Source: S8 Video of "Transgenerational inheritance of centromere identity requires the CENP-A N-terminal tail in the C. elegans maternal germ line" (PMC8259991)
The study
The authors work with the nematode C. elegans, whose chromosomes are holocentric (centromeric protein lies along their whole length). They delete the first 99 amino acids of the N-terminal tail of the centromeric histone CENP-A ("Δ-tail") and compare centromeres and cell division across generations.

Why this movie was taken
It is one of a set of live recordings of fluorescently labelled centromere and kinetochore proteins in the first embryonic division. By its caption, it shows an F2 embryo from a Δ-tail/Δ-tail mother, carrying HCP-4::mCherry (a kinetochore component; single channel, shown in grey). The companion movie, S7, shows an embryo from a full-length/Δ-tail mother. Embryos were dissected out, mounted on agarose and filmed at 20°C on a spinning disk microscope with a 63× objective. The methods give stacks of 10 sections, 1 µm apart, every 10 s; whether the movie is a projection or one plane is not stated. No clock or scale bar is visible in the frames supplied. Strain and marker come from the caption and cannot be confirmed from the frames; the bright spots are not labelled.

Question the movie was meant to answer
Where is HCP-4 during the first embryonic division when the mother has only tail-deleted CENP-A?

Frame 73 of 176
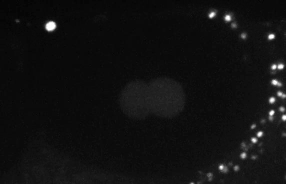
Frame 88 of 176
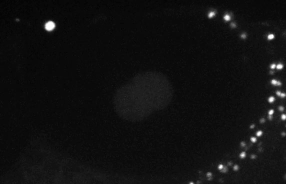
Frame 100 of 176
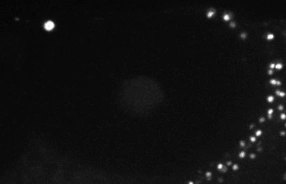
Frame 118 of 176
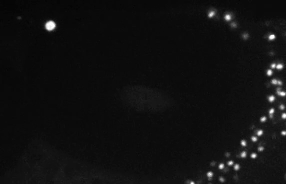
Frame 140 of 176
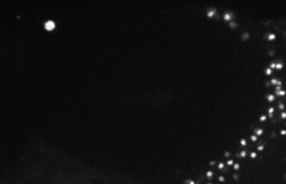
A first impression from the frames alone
HCP-4 never concentrates on chromatin from envelope leakage to haze loss, although the protein is present. Seen: an even HCP-4 haze fills both pronuclei, thins, stretches and disappears, and no thread, plate, paired foci or separating bars emerge even when the masking haze is almost gone. Established: holocentric chromosomes normally carry HCP-4 along their length, dependent on CENP-A. My earlier notes record threads, plate and bars in companion S7. Inference: recruitment failed on both parental chromatin sets, so HCP-4 supply or import is not the obvious limit. This is the study's intended result; CENP-A loss, non-binding CENP-A and trace HCP-4 remain unresolved.

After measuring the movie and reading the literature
Kinetochore protein HCP-4 fails to form a plate
In the one filmed worm embryo whose mother had only tail-deleted CENP-A, the kinetochore protein HCP-4 fills both nuclei but never forms the plate or paired bars seen in the control, as the authors already report, though a faint central streak of unknown origin lasts into the late frames.

First, what is missing: S8 has no DNA or CENP-A marker, no raw stacks and no second HCP-4 F2 embryo. Claims about chromatin are therefore inference.

In C. elegans the inner kinetochore protein HCP-4 (CENP-C) normally coats condensed chromosomes, forms a plate, then travels as two bars. In the one F2 embryo filmed (1 of 1) no plate or bars form; in the one HCP-4 control, S7 (1 of 1), they do. Both pronuclei fill evenly, leak at about frames 85-91, and the haze is drawn into a spindle shape and fades. Fine texture stays at 0.06-0.10 of the signal to frame 130 while S7 climbs to 0.33. Pasting S7's plate into S8 shows that half its displayed brightness would be seen, and 20-30% might not. 'Never concentrates' is a bounded statement.

Three measurements speak against a perfectly featureless haze. Its texture exceeds cytoplasm noise 1.5-2 times and repeats weakly between images (0.29-0.59, null 0.09-0.27); diffuse ROD-1 haze in S6 repeats as much, so this is not proof of chromatin. There is a faint notch at frame 118. Most clearly, a narrow central streak survives beyond frame 146: at 145-151 its signal is 982 against a null maximum of 153, at 160-163 still 356 against 55. It tilts 31 degrees between successive images. It may be trace HCP-4 on the unsegregated chromatin, which S4 shows as an elongated mass, or the last of the haze, since decline is smooth and even dextran gathers in this region. I favour haze, about 60 to 35.

The reading holds in outline. F2 movies with other markers lack a plate in 2 of 2 (S2, S6), and F1 controls form one in 2 of 2 (S1, S7). Pronuclear HCP-4 is no lower than in S7, display scaling aside. Complete CENP-A loss is the weaker option: the paper finds Δ-tail CENP-A on F2 chromatin but not bioriented (Fig 3B). Failure on both parental sets was not tested, because chromosomes are invisible in S8.

The paper states the result outright, with HCP-4 stills in Fig 5B. Earlier work, cited in PMC8714079, found that KNL-2 loss stops kinetochore assembly. The finding is the study's intended result. What is left as new is a detection limit and a faint streak, from one embryo in compressed video.

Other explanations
1. Trace HCP-4 on unsegregated chromatin makes the late streak: about 35%. For: compact, single, tilting, narrowing, still above null at f160-163; S4 chromatin forms an elongated tilted trail. Against: smooth fall from the haze, weak by f163, whereas S7 bars are still visible at f164; no DNA marker.
2. Streak is the last spindle-region remnant of the haze: about 60%. For: smooth decay; ROD-1 in S6 makes spindle-aligned haze; dextran also gathers in this region (PMC9273622). Against: S6 haze stays 41-61 px wide while S8's narrows to 13 px; S6 is a different protein and ends earlier.
3. Plate outside filmed planes: about 3%. Both pronuclei and the elongating haze are in view; projection or plane is not stated.
4. Low HCP-4 supply or import: about 3%. Pronuclear integral about 40,000 against 30,000 in S7, scaling caveat.
5. Bleaching or display change: under 2% for the missing plate; background steady. Bleaching was not measured separately and could contribute to the final fading.

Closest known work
PMC8259991 (opened; source): same result from the same movie. Left over: a detection limit and the unmentioned late streak, both n = 1. PMC8714079 (passages opened): cites complete failure to recruit other kinetochore proteins after KNL-2 depletion; its own phospho-mutant keeps CENP-C levels, a different perturbation. PMC9273622 (passages opened): proteins and dextran accumulate in the spindle region after breakdown; no HCP-4. PMC8450102 (keyword search inside gave no match): artificial chromosomes. PMC11423810, PMC11634037 (seen in search only, not opened): CSR-1 and HCP-3; CENP-C and PLK-1.

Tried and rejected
Threads, plate or bars by gain, smoothing and averaging: none. Streak as noise: rejected by 86 null positions. Image-to-image texture correlation as a chromatin test: not decisive, since diffuse ROD-1 haze scores as high. Notch at f118: weak, left open. Streak width, tilt and decay against S6 and S4: not decisive. My first statement that the signal is zero by f160 is withdrawn. Moment segmentation after f160 locks onto the background gradient and was not used.

